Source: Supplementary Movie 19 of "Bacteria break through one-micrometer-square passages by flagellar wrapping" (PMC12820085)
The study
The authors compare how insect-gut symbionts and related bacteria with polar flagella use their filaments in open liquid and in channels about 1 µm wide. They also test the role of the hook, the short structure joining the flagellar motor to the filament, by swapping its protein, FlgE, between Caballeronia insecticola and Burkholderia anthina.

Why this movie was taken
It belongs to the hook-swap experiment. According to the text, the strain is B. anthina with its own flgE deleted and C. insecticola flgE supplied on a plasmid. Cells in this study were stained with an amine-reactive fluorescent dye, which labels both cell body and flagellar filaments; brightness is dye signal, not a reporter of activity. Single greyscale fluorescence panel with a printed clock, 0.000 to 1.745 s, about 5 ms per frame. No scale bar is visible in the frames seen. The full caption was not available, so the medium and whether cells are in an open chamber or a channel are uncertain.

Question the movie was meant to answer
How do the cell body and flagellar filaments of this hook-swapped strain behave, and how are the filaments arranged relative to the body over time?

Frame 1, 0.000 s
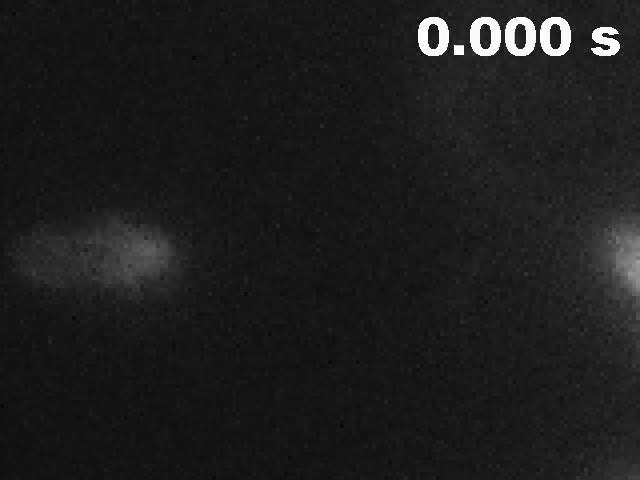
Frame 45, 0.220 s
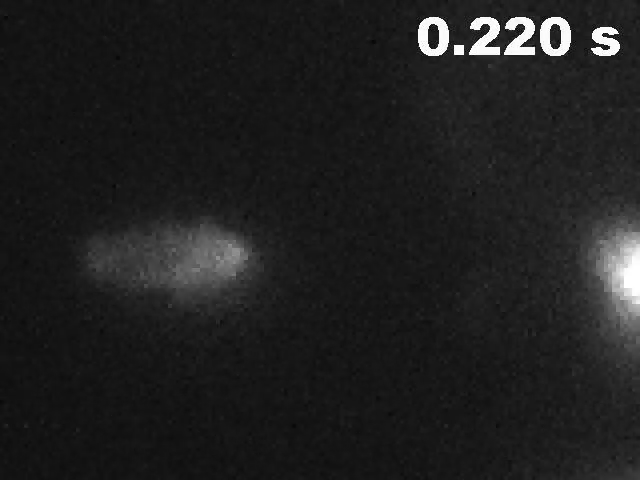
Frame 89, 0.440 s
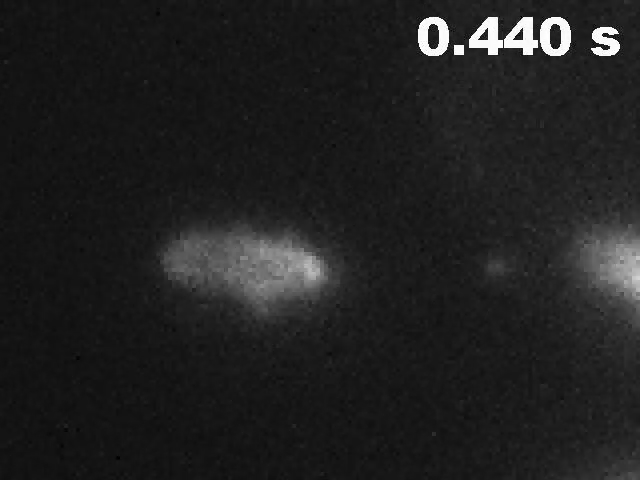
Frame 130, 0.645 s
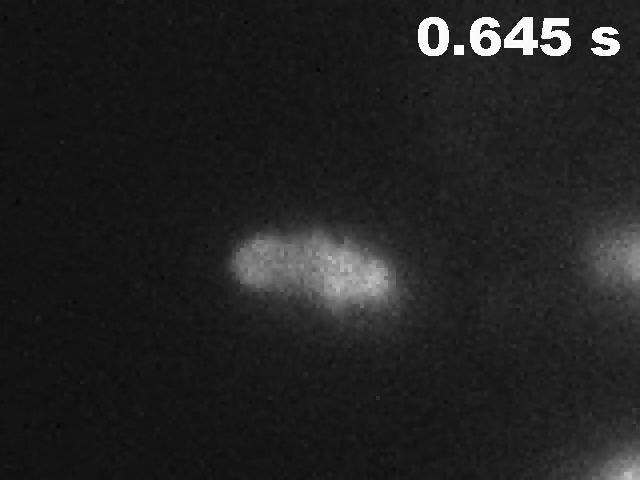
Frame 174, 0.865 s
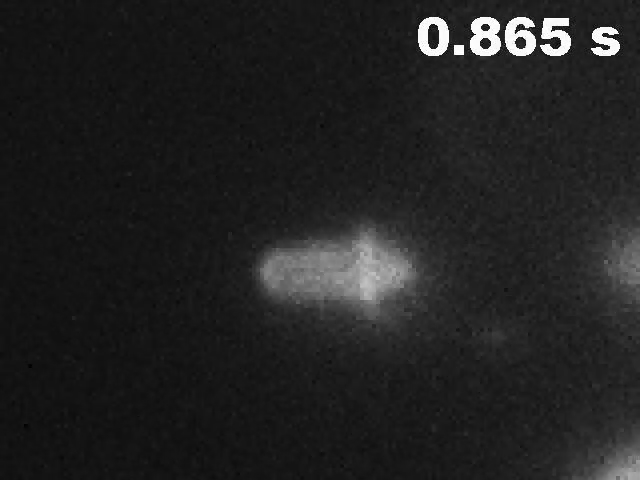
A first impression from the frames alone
Filaments of the hook-swapped B. anthina cell appear wrapped for the whole record, with no trailing tuft or full unwrapping. Seen: crests of dye run rearward on alternating flanks from behind the leading pole, the same pole leads throughout, and no tuft is resolved behind the rear pole. Established: in other polar flagellates a wrapped bundle turns like a screw thread around the body. Inference: the cell stays wrapped, even across the pause, so with C. insecticola FlgE the state looks stable rather than a brief excursion. The wide, free swings suggest an open chamber, so tight confinement may not be needed. No strand or base is traced, and one cell cannot assign the cause to the hook.

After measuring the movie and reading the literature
Wrapped flagella bunch into a collar, then re-wrap
In the one filmed Burkholderia cell given a symbiont's flagellar hook protein, the flagella appear wrapped around the front of the body, but once, for about a quarter of a second, the wrap seems to gather into a collar near the front end and then spread back again.

What could not be tested comes first. This is one cell in the only movie of the strain; no strand or base can be traced, no matched control strain is shown, and collar episodes were not scored in wrapped C. insecticola cells.

The question is whether this B. anthina cell with the C. insecticola hook protein stays wrapped for the whole 1.75 s. In the body's frame, bright crests leave the region behind the leading pole and run rearward on both flanks, fading 0.8-1.0 um before the rear pole. They repeat at 12-14 Hz. The direction exceeds a shuffled null in four of five windows on each flank. Support is uneven: the upper flank is weak in several stretches, the flanks are not consistently out of phase, and the body has a small wobble at the same frequency, though its main swing is 3-4 Hz. No trailing strand appears from frame 91 on; the same kind of test gave a clear signal for a native-hook tuft in 6 of 8 samples. A wrap over the front two thirds is the best account.

It is not shown to be steady. In one interval, frames 145-196, each flank keeps one crest, the wrap withdraws to 1.9 um from the rear pole, and the crest rocks fore and aft. A transverse band is visible in frames 172-176, and crests then run rearward again. I read this as turns stacking into a tilted collar and spreading out. Against it, frames 21-65 also show a short wrap, flank antiphase inside the interval is weak, and the lower flank is still partly rearward at its start. Forward speed dips as it begins, but sideways motion continues and a later dip has no collar, so no link is claimed.

The paper already reports that this strain wraps, citing this movie, and calls it infrequent. The legend names liquid with 0.4% methylcellulose and no channel; wrapping outside channels is known from Movie S9. The first reader's "stable" state is therefore unsupported, while "no full unwrapping seen" stands within the limits above. Fig. 4e gives no morphology fractions for this strain.

What is left as new is small: one reversible collar-like interval in one hook-swapped cell. It resembles the stiff-hook simulation and the ring state of native B. anthina. A published model lets torque as well as the hook set the mode, but nothing here tests cause. Scoring collars and dwell times over many cells of native, self-complemented and swapped strains would decide.

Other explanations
1) Steady wrap, with the collar an effect of focus, depth or view (about 0.2). For: brightness changes greatly and the apparent reach is also short in frames 21-65. Against: crest number, reach and direction change together, with a visible band.
2) Short partial unwrapping ahead of the front pole, then re-wrapping (about 0.15, may overlap the main account). For: crest reaches 2.3 um, haze at the front pole in frames 165-169. Against: no free strand resolved; halo could hide one.
3) Body wobble or tracking error making the crests (about 0.05). For: a small 13-14 Hz angle component. Against: it is about 6% of the 3-4 Hz swing and a rigid wobble would not give crests travelling along the flank.
4) Unseen trailing tuft (about 0.05; untested before frame 85).
5) Motor reversal (about 0.1). Rotation sense could not be read, so this is untested.

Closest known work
Nearest: PMC12820085 (source, opened). Same: this strain wraps, native B. anthina forms rings, a stiff hook gives incomplete wrap in simulation. Different: these are given as outcomes of different hooks or filament mechanics; no switch within this cell was found in the parts read.
PMC9021275 (opened, passages): theory in which hook bending modulus and torque jointly set wrapping, pull, push and overwhirling. Different: no wrap-collar-wrap excursion seen in the passages read.
PMC5711944, PMC9765564, PMC6299084: search abstracts only, not opened; wrapped modes or filament mechanics in other polar flagellates.
Left as new: one reversible collar-like interval in one hook-swapped cell.

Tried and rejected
First segmentation lost part of the body in several frames, replaced in a check. First kymograph was blanked by off-field pixels, redone in a check. Centre-line kymograph gave no consistent direction, so handedness and rotation sense were not read. The speed dip was not tied to the collar, since a second dip lacks one and net displacement stays at 4.0 um/s. An earlier wording that the body swings at only 3-4 Hz was too strong: a small 13-14 Hz part exists.

